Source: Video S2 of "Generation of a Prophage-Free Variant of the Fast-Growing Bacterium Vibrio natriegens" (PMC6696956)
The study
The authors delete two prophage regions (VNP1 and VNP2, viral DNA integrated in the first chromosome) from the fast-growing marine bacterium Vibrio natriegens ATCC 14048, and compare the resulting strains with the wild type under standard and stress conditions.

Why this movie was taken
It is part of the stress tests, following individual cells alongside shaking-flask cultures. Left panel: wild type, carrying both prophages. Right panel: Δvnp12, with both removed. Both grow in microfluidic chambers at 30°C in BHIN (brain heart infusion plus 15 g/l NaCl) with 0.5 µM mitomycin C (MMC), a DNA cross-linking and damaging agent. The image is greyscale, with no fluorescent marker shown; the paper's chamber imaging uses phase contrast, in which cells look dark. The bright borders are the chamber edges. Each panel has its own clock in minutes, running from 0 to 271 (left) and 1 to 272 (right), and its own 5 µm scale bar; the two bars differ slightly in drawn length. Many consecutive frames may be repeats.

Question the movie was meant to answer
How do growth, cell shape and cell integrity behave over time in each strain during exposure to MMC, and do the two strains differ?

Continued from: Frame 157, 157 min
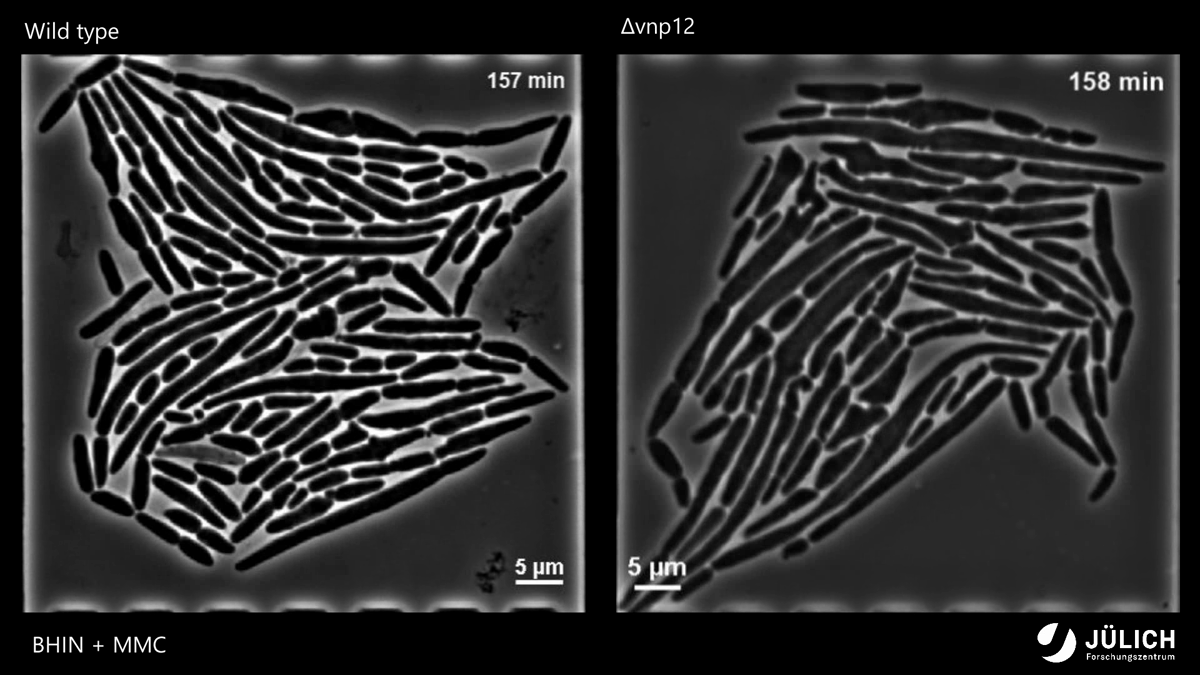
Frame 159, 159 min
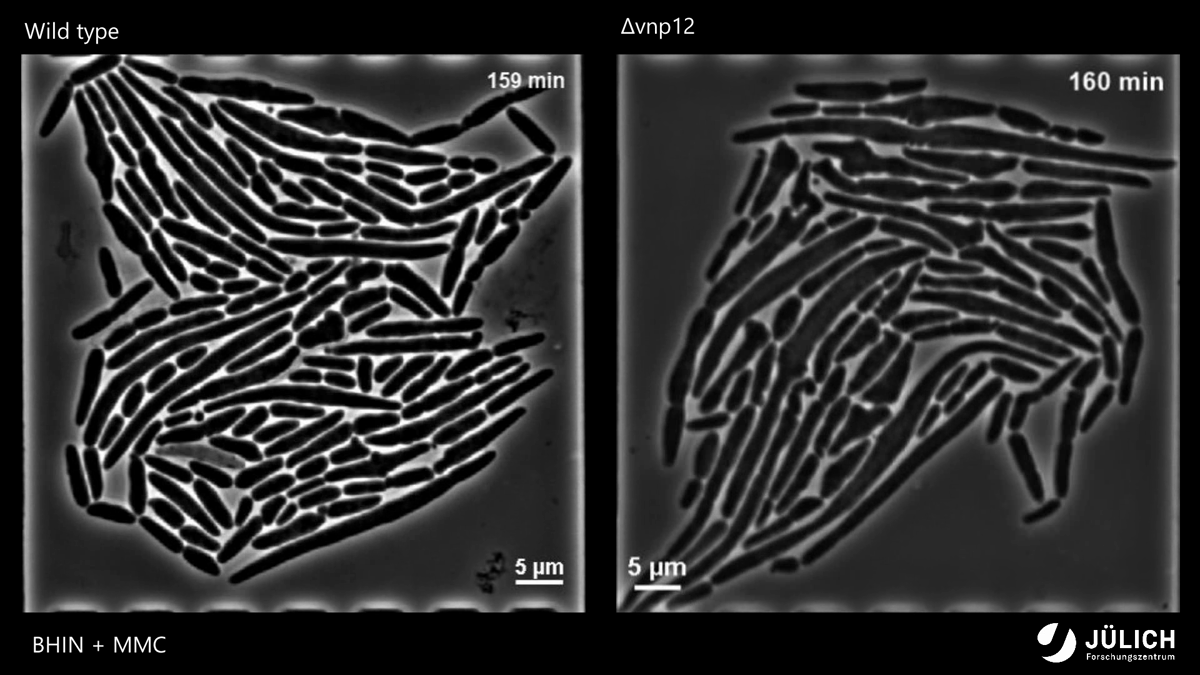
Crowding is now reorganising both colonies while growth continues, with no new lysis visible. In wild type, a row of short rods beneath the lobed cell buckles: several rods lined up end to end at 157 min have swung side by side, almost at right angles to some neighbours, by 159 min. Lengthening and division probably compressed the row until it folded. Separated short rods can pivot this way, whereas filaments mostly bend or slide along each other. The long filament along the lower edge gains about 7%, so envelope synthesis has not slowed. The lobed cell stays dark, the putative minicell remains small, and the grey ghost neither grows nor breaks up.

In Δvnp12, the long upper filament lengthens by about 5 to 6% and reaches the chamber's edge, a pace similar to the wild type's. Short rods at the lower flank swing into an open loop, still touching end to end, either adhering or not fully separated. Its swollen cells remain intact, so severe shape defects are still being tolerated.

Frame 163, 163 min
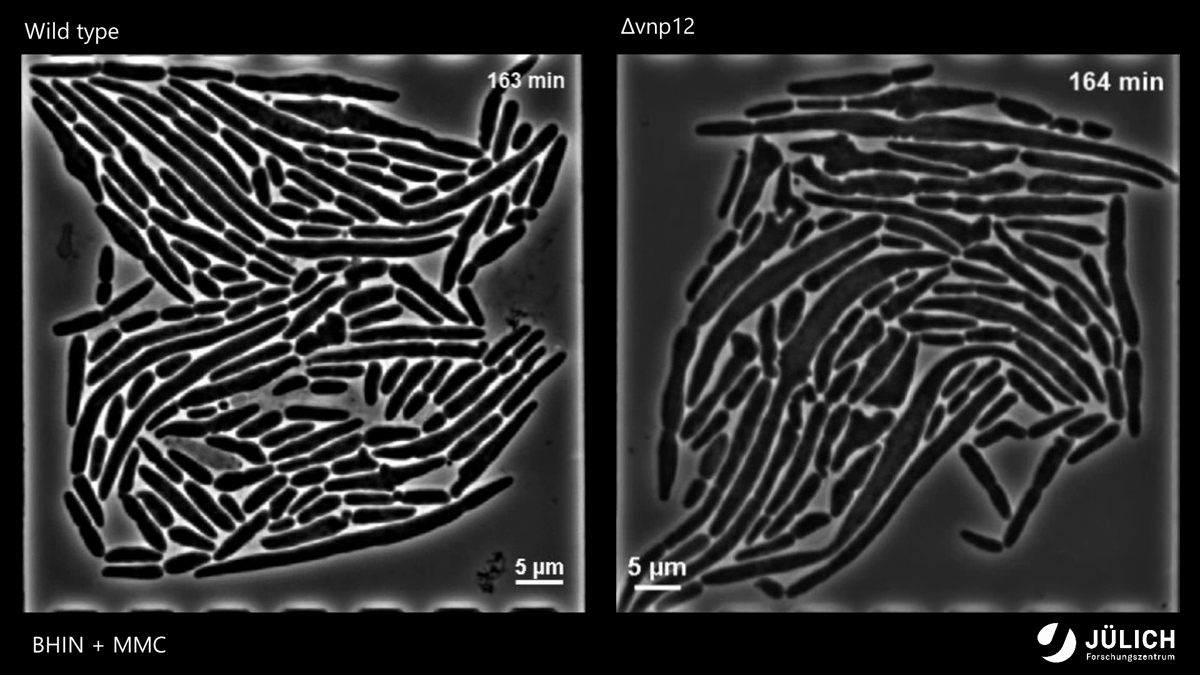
The wild type's reprieve ends with another abrupt lysis, this time deep inside the colony. A filament of about 20 µm beside the putative minicell is uniformly dark and still lengthening at 161 min. By 163 min it is gone, leaving grey residue in a pale gap that its neighbours are starting to fill. Hemmed in on all sides, it could hardly have drifted away, so this is stronger evidence than the losses at the edge. Growth right up to sudden rupture again fits holin-timed prophage lysis, although turgor bursting a damage-weakened wall would look similar.

The minicell and adjacent rods stay dark, so the failure is confined to one cell, and the older ghost keeps its outline. Beyond the flank a waisted wild-type rod pinches into two, and the long lower filament gains roughly another 15%, so growth and some division continue.

Δvnp12 filaments also lengthen, some broad and swollen, without visible lysis. One short cell just inside its flank, dark at 160 min, begins to look greyer than its neighbours, which could be the start of a leak. The contrast still rests on only a few wild-type deaths.

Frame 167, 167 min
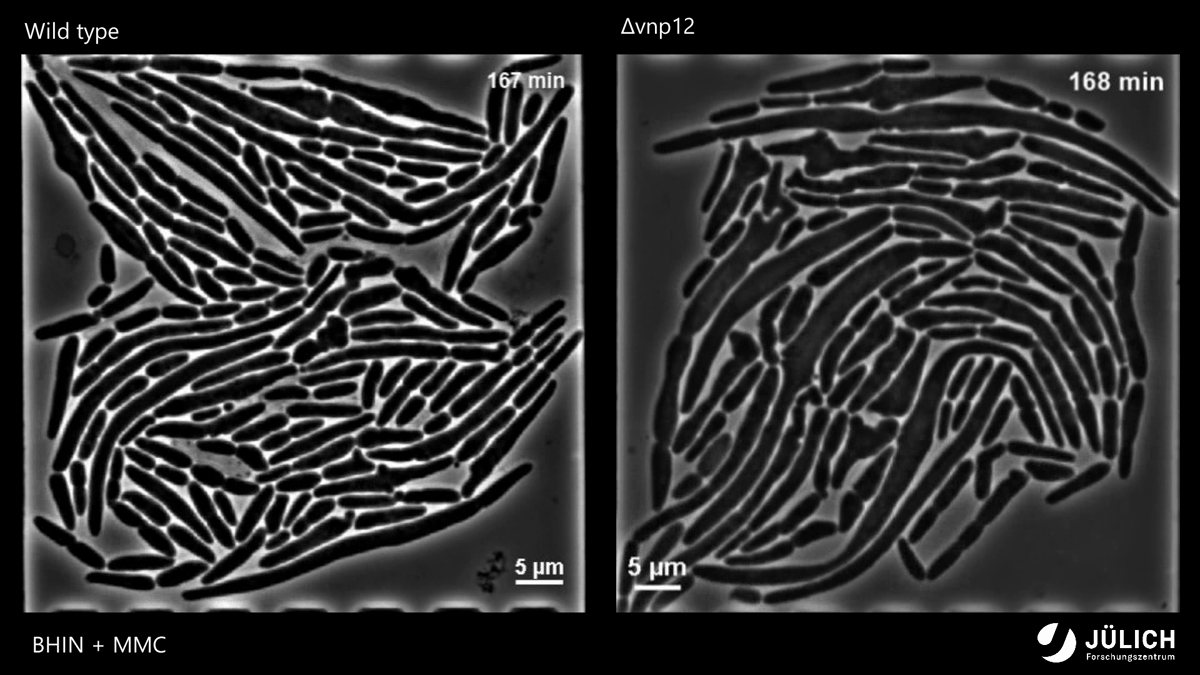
The wild type is now lysing at a faster rate, losing an interior filament in each of two successive two-minute steps. A smooth, dark filament of about 16 µm, lying between the upper and lower halves of the colony, vanishes between 163 and 165 min. By 167 min a second, apparently 25 µm or longer, is gone from the parallel bundle above it. Each leaves a grey, elongated gap with its immediate neighbours still dark, so sudden lysis explains the losses better than movement. With the earlier interior loss, that makes three in about six minutes.

All three were filaments, fitting a common trigger in which DNA damage blocks division and probably induces a prophage, although long cells are also the easiest deaths to notice. Intact neighbours suggest each cell follows its own lysis timer; any released phage need not infect adjacent lysogens, which are often immune.

Surviving wild-type cells keep elongating, the long lower filament by about 8%. Δvnp12's upper filament grows similarly, and its filaments and swollen cells do not burst, strengthening the prophage explanation for sudden lysis. Its short flank cell, however, is distinctly pale by about 166 min with its outline kept, so cells can probably lose their contents slowly without either prophage.

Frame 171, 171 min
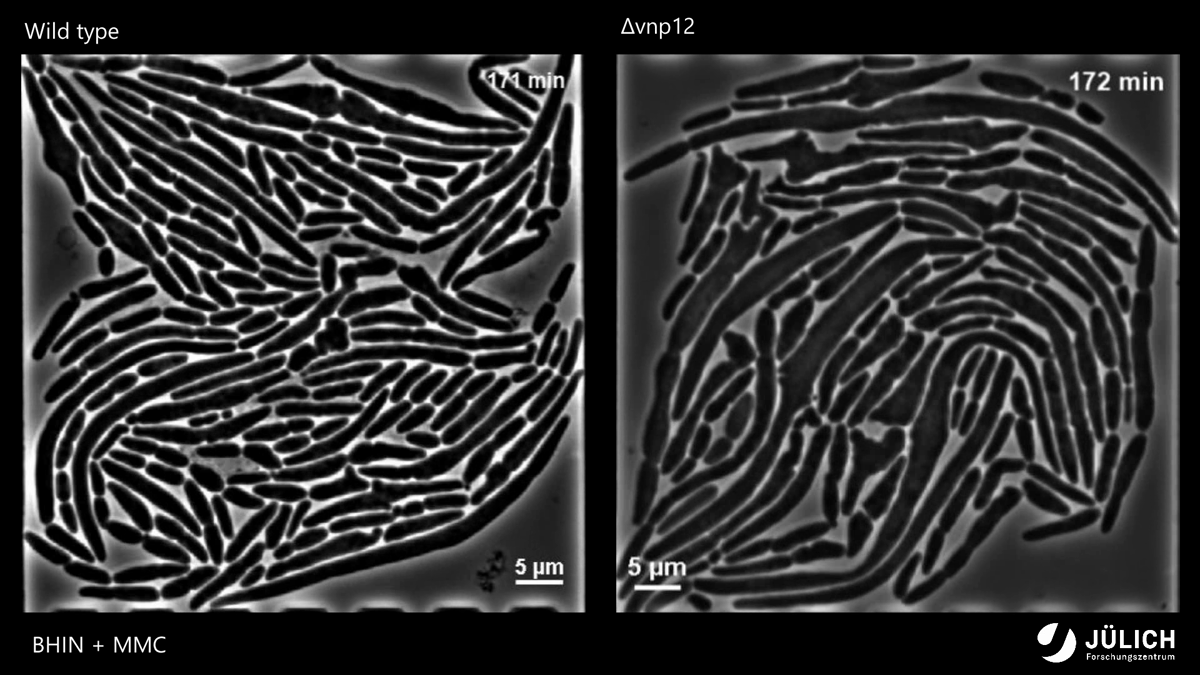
The wild type's burst of visible lysis pauses, and the survivors quickly reclaim the lost space. The elongated gap left in the parallel bundle closes as neighbouring rods lengthen and slide together. The grey residue deeper in the colony persists, squeezed between intact dark cells. I see no unambiguous new rupture. At one corner of the chamber, short rods are replaced between 169 and 171 min by a filament bent into a hairpin, more likely traffic at the edge than death, so I would not count it.

Growth is now working against confinement. The long wild-type filaments on one flank bow outward until one lies along the wall, while the lower-edge filament lengthens by another 8% or so. Their smooth curves show that the walls can bend without immediately breaking.

Δvnp12's upper filament also extends, and a deeper filament appears to slide along its broad neighbour. Its swollen, angular cells are as crowded and still show no lysis, so crowding or distortion alone probably does not explain the wild-type ruptures.

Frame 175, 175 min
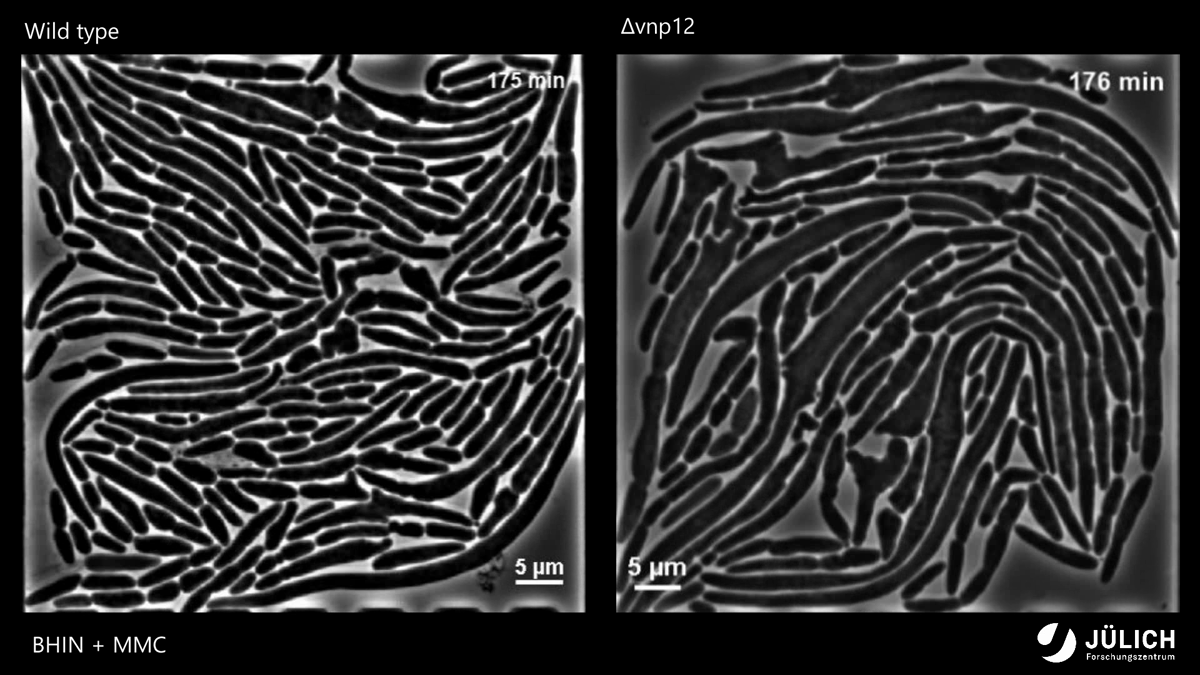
The wild type probably loses another filament, the one that had bowed outward along the chamber wall. If a single cell, it is more than 30 µm long, and it stays dark and smoothly curved at 173 min but is gone by 175 min. Grey haze lies along its former path, and one end had been wedged among neighbours, so lysis is likelier than escape, though its place at the wall keeps exit possible. The next filament inward swings out to the wall and the short rods between them scatter, as if the lost cell's turgid envelope had been resisting the colony's growth pressure.

Sudden failure while dark again fits prophage lysis. Bending stress on a weakened wall could have contributed, but the similarly curved neighbour survives, as does the lower-edge filament, still lengthening and now bent around the chamber corner.

In Δvnp12, the long upper filament's free end turns down along the flank as it grows under confinement. Its swollen cells remain dark, with no clear lysis.

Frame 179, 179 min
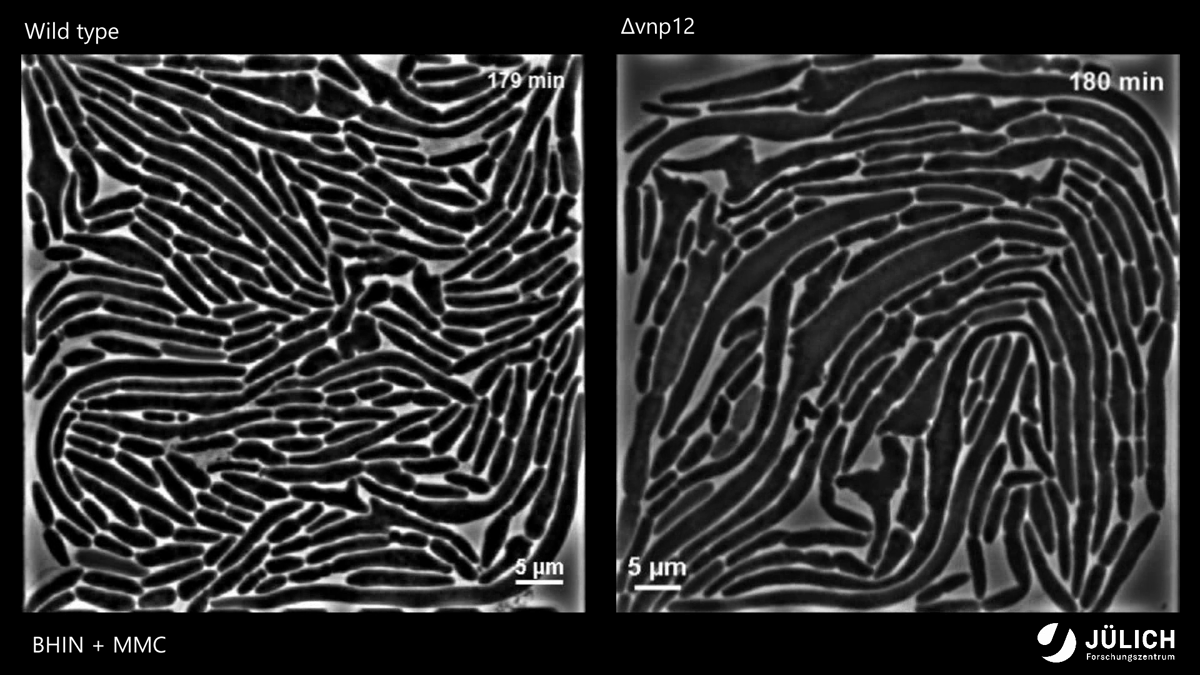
The wild-type colony keeps building envelope faster than it loses cells, and growth now pushes it into its remaining free space. Its long lower-edge filament stays dark as neighbours press it further into the chamber corner, squeezing the debris there. The loose rods scattered after the last loss are packed together again within four minutes. The lobed cell stays dark.

Lysis has probably not stopped: in the upper bundle, a filament seems to vanish between 175 and 177 min, leaving a pale gap with faint grey residue. Crowded neighbours shift at the same time, so this case is weaker than the interior losses. A rod near the lower flank also looks paler, perhaps leaking like the earlier ghost.

In Δvnp12, some filaments are two to three times as wide as nearby rods, suggesting that width control, as well as division, is failing. They still do not burst. The short flank cell that paled about a quarter of an hour ago remains grey and no longer grows like its neighbours, so slow death without prophages is likely.

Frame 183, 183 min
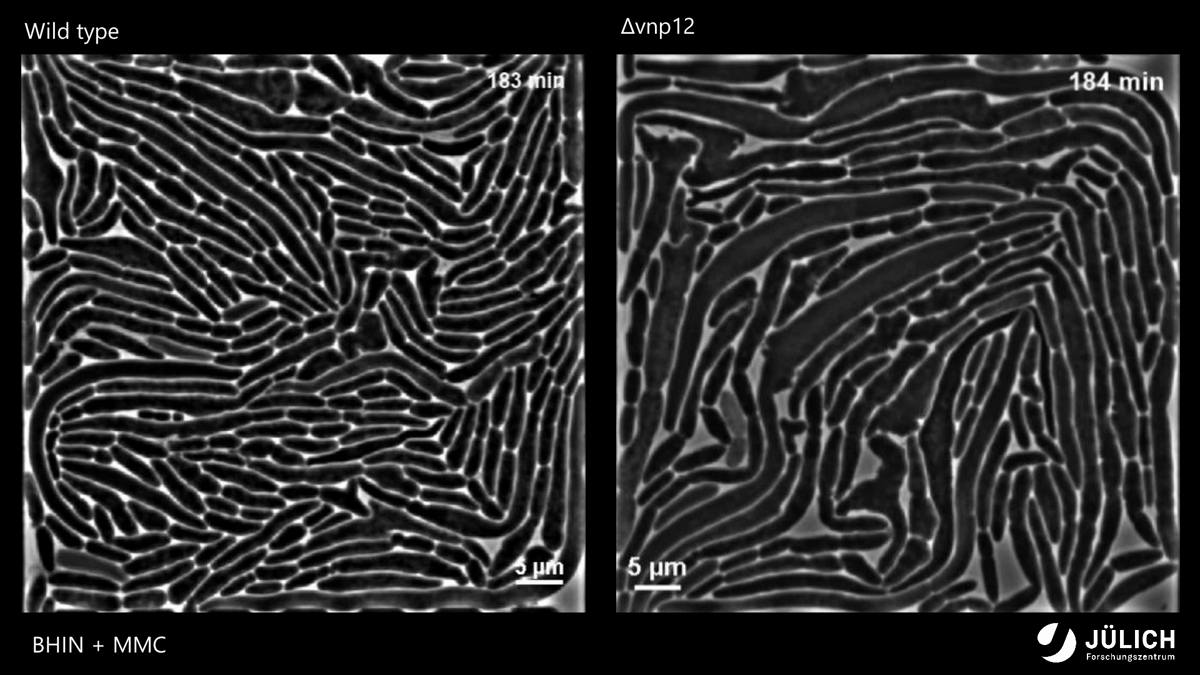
Both strains are still building envelope, and growth is now squeezing out the last free space. In wild type, neighbouring rods close over the pale gap in the upper bundle and the grey residue deeper in the colony, while the lower-edge filament is pressed along the wall. I see no clear new rupture, though growth this crowded could quickly hide one.

The pale wild-type rod near the lower flank stays grey with its outline intact, supporting slow leakage. The short grey Δvnp12 cell also stays pale and is pushed about by its neighbours, so it is probably dying too. Loss of cell contents therefore probably does not require VNP1 or VNP2, whereas abrupt lysis has so far been clear only with them.

In Δvnp12, the upper filament is forced tightly into a corner, and an arched filament deeper in the colony is folded to a sharp point within four minutes. The angular, swollen cells are pressed together with ragged borders, perhaps from uneven wall growth, yet remain dark. Compression alone is not bursting these damaged envelopes.

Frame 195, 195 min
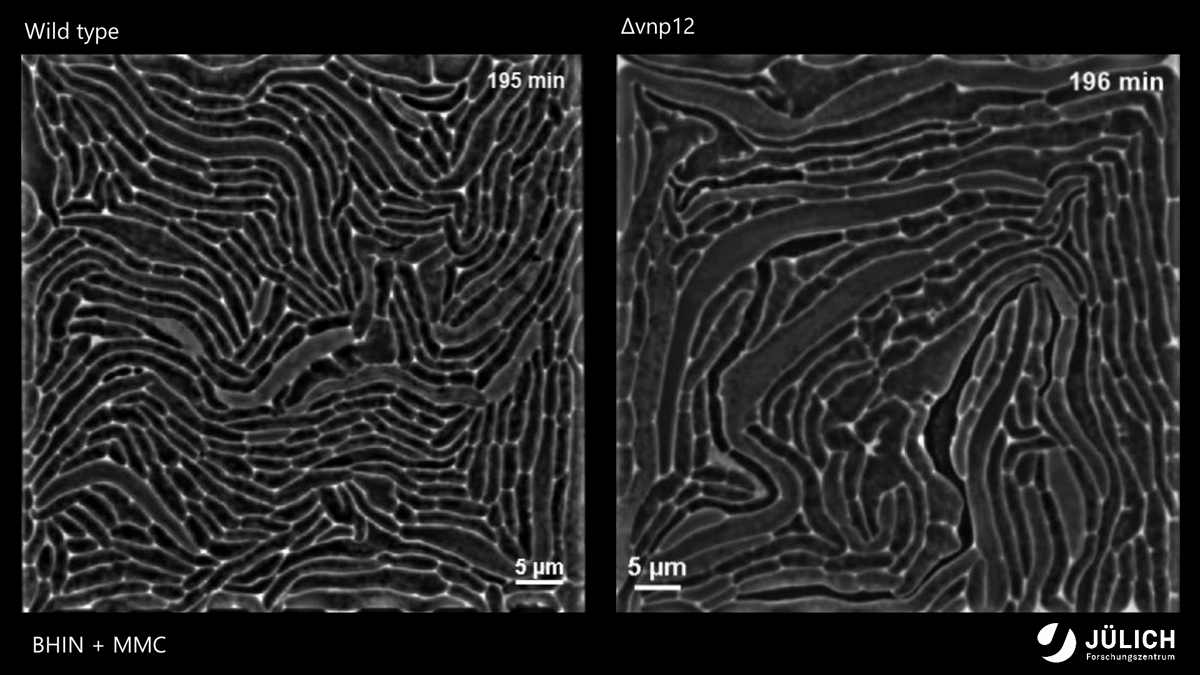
Growth has now filled both chambers, so damaged cells deform one another instead of spreading. Wild-type rods close nearly every gap, and their parallel rows buckle into waves, showing that many cells still elongate. The hairpin filament at the flank is lost from view between 185 and 187 min; lysis and displacement cannot be separated. By 195 min several long cells near the colony centre are distinctly grey but still outlined, probably because they have lost dense cytoplasm while tight packing holds their remains in place. The general loss of contrast comes partly from packing, so only cells paler than their neighbours count.

In Δvnp12, wide filaments become still broader and paler, perhaps diluting their cytoplasm. Between them, a swollen cell is squeezed over 12 min into a thin, concave, very dark strip. Concave sides suggest that its neighbours have the higher turgor; it may have lost water and become denser, though nothing here shows whether it has died or only shrunk for a time. The earlier grey cell is crushed to a remnant, as expected of a dead cell. I see no abrupt Δvnp12 lysis, but its cells are clearly not all healthy.

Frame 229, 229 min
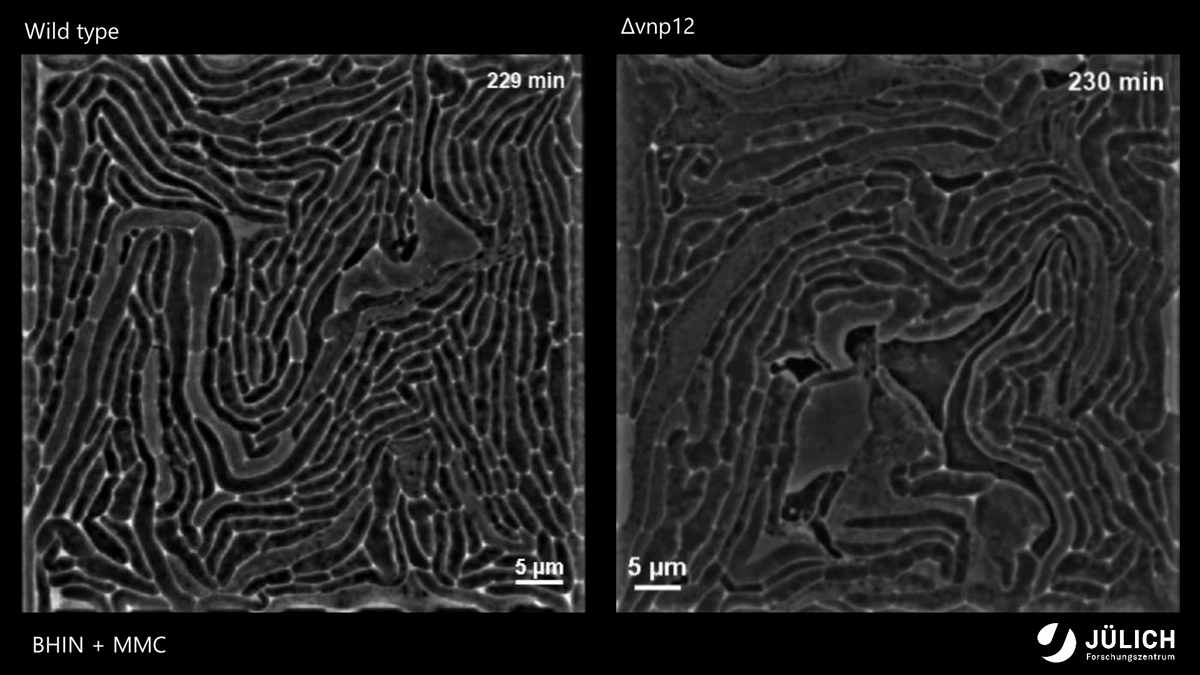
Δvnp12 is now losing cell integrity too, so prophages are not needed for severe damage. Between 208 and 210 min a cell on one side of the colony turns abruptly into a thin, ragged, very dark body with a bright spot. The central swollen cells broaden until about 218 min; by 224 min several borders have broken down into a mottled grey area, and another shrunken, dark body with bright spots has appeared. Probably some cells balloon and dilute, while others suddenly lose turgor and collapse. This qualifies my earlier contrast, although no cell is caught in the act of bursting. A smooth, pale, angular area roughly 8 by 11 µm, outlined at 230 min, could be an emptied giant cell or fluid trapped between cells.

The concave dark strip is broad and grey again by 198 min, and a similar one forms by 210 min, so this shrinking is reversible and is not death in itself.

Wild-type cells keep growing, folding their rows into steep bends, and most remain narrow, dark rods. The lobed cell, which had endured since about 139 min, swells to a broad triangle, greys by 227 min and is a smooth pale patch by 229 min, with shreds beside it. Its wall defect has probably ended in loss of its contents. Lysis may have removed many damaged wild-type filaments, leaving space for dividing survivors, whereas Δvnp12 retains its filaments and they keep swelling.

